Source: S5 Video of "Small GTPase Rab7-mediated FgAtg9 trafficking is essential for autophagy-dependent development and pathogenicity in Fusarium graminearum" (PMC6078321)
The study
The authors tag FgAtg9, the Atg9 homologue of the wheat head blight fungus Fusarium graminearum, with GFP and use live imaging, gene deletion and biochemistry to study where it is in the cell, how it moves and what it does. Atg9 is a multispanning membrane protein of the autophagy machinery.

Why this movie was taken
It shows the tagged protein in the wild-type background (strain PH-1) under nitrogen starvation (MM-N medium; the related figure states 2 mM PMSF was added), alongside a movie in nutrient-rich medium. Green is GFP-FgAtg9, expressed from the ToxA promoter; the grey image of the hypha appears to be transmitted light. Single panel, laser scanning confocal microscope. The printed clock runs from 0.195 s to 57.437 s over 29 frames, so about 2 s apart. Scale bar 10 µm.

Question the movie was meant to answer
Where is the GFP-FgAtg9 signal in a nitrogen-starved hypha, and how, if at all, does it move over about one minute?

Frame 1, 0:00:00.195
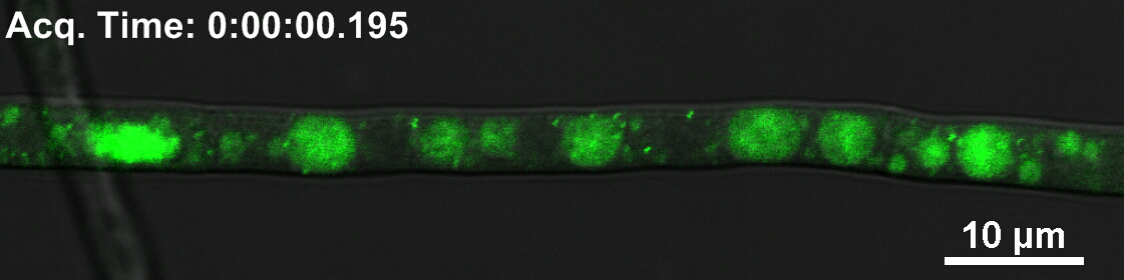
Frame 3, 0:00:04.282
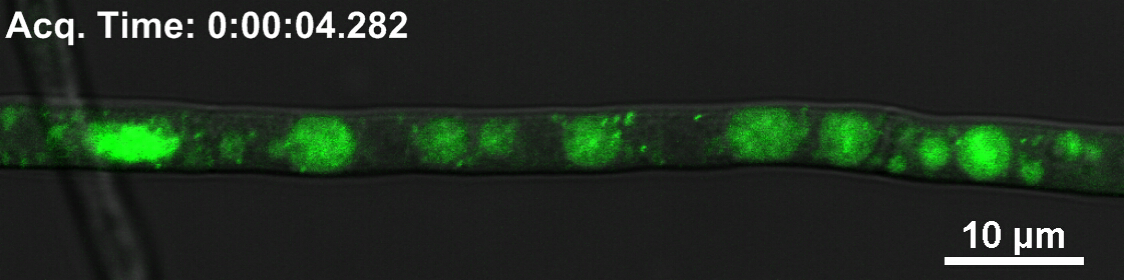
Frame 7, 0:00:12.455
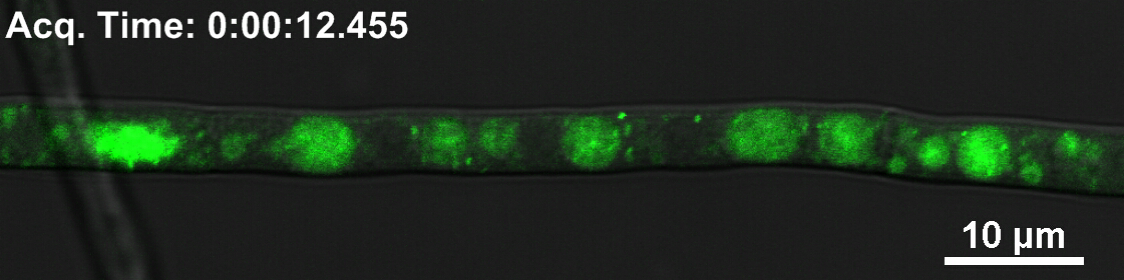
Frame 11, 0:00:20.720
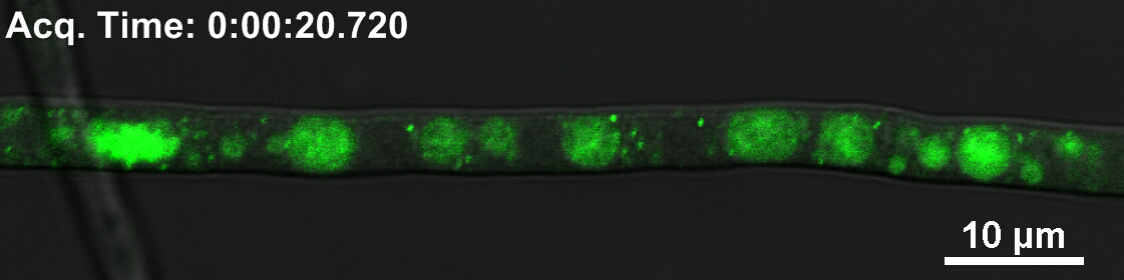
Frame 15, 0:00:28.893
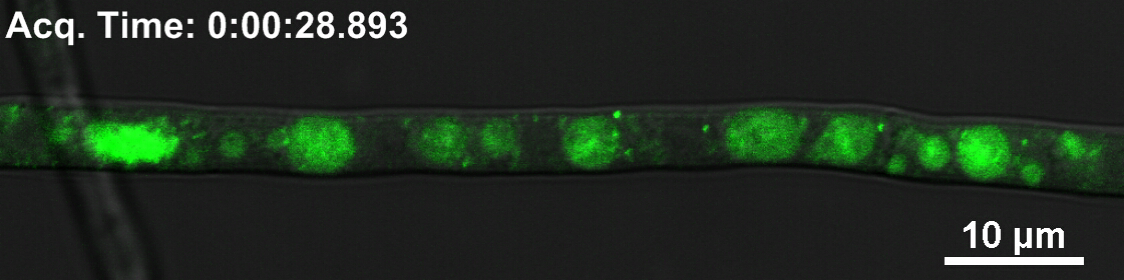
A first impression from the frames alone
One site at a vacuole pole is occupied by an FgAtg9 spot for most of the minute. In the close-up, a spot or short smear sits at this pole in nearly every frame. By eye its position varies by about half a micrometre or less. It is sharp at about 2, 14, 31, 35, 43 and 53 s and hazy in between. At about 25 and 33 s a second spot lies beside it. This is the steadiest location in the hypha, and the notes do not follow it. In yeast the autophagosome assembly site lies next to the vacuole, so a fixed site visited by changing carriers is a plausible reading. A vacuole contact site, or a cleft between two vacuoles that traps carriers, would look the same. The role is my inference.

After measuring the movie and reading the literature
A near-stationary Atg9 spot between two vacuoles
In one starved fungal thread, a spot of the autophagy protein Atg9 stays for most of a minute where a small vacuole touches a large one, but at least two other spots in the same thread are just as steady, and nothing shows it to be a special autophagy site.

Atg9 carriers in a starved Fusarium hypha move among GFP-filled vacuoles. The first reader picked out one spot at a vacuole pole as the steadiest place and suggested a fixed autophagosome assembly site. The spot is real; its singularity is not supported, and its role cannot be tested here, because the cell carries no assembly or vacuole-membrane marker and was not bleached.

Seen. The pole is a junction: a small dim vacuole touches the large one and the spot lies in the notch. A filter finds a peak there in 29 of 29 frames, spread 0.07 µm across and 0.19 µm along the interface. Because two overlapping lumens can give a weak peak without any spot, I simulated them: the spot is secure in about 19-22 of 29 frames, and the hazy, mostly late frames are not. The reader's sharp and double-spot times match. There is no drift or repeated frame.

Counts against uniqueness. At least two other places outside the vacuole lumens are as persistent: 21 and 24 of 29 frames at the strict threshold, against 22 here, with similar scatter. Most vacuole edges are not like this (median 1 of 29 in a perimeter control), so retention is selective but not confined to this spot. Persistent places also occur in the other movies: 5 of 5 at the loose threshold, 4 of 5 at the strict one, where the DMSO control has none. The authors' kymographs also show long tracks.

Does the notch hold the spot? I tested six neighbouring vacuole pairs. Only this one has a persistent spot, but it is also the only pair that touches; five pairs separated by 0.6-1.2 µm reach 8 of 29 at most. One touching junction supports no rule. Two persistent places need no such notch, and movement coupled to the small vacuole is weak. I therefore keep only 'lingers at a vacuole surface', and leave trapping in the notch as a guess.

Do carriers change? Second spots pass nearby and brightness varies beyond lumen noise, but no more than at other persistent spots. A single resident moving through focus would look the same at 2 s in one plane.

The paper already reports puncta closely associated with the vacuolar membrane and shows them; none of Figs 1-4, S2 or S3 singles out this site. A vacuole-tethered assembly site is established in yeast. What remains is one ordinary lingering spot, correctly seen and over-ranked. An Atg8 or Atg17 marker, a vacuole-membrane dye and bleaching would decide it.

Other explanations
(1) Autophagosome assembly site (PAS) visited by changing Atg9 carriers: about 10%. For: starvation, vacuole-adjacent, yeast precedent; brightness varies beyond lumen noise (LoG SD 9.7 against about 5.3); second spots nearby. Against: persistent puncta also occur in rich medium and in the rab7 mutant; brightness CV of about 0.23 lies within the range of other persistent spots (0.09-0.41), so turnover is not shown; no Atg8/Atg17 marker in this cell; Fig 2C colocalisation with Atg8 is only partial.

(2) Vacuole-vacuole contact or fusion domain carrying Atg9: about 12%. For: exactly at the only touching junction. Against: one junction only; a spot rather than a line; no fusion within the minute.

(3) Overlap of two lumens or a vacuole fold as the whole signal: about 8%. For: simulated overlap reaches mean 29, 95th percentile 37; hazy frames fall in that range. Against: 19 frames above 40.

(4) Chance passages without retention: under 5%. Mean occupancy outside interiors about 1/29.

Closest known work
Nearest opened: PMC6078321 (source; passages and figures): same protein and movie; vacuole-membrane-associated puncta and persistent tracks already reported or plotted. Left as new: only that one spot sits at one touching vacuole pair.
PMC6899017 (opened, passages): yeast Vac8 stably anchors the PAS to the vacuole; Atg9 vesicles join it. Differs: marker-verified PAS, yeast, no vacuole-vacuole notch.
PMC4674805 (opened, passages): FgMon1/FgRab7 in F. graminearum vacuole fusion and autophagy; no Atg9 site in the passages read.
PMC8664900, PMC7615383, PMC10196871 (search abstracts only): Vac8-nucleated PAS; Atg9 transport to the PAS in yeast.
PMC3410421: tried, not in the open collection.

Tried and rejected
Drift and duplicated frames: excluded. Two-lumen overlap: rejected for sharp frames, not for hazy ones. Attachment to the small vacuole: weak (frame-to-frame r 0.27). Exchange of carriers from brightness: not established; lag-1 correlation -0.27. Unique persistence: rejected. General trapping at vacuole junctions: not supported, 1 of 6 pairs, though only that pair touches. Limits: the filter also flags static structure inside bright lumens, so cross-movie counts are rough; vacuole radii in a check were set by eye; in a check the comparison set omitted this site because the mask merges the two vacuoles; fits at the width bound were not used as sizes.

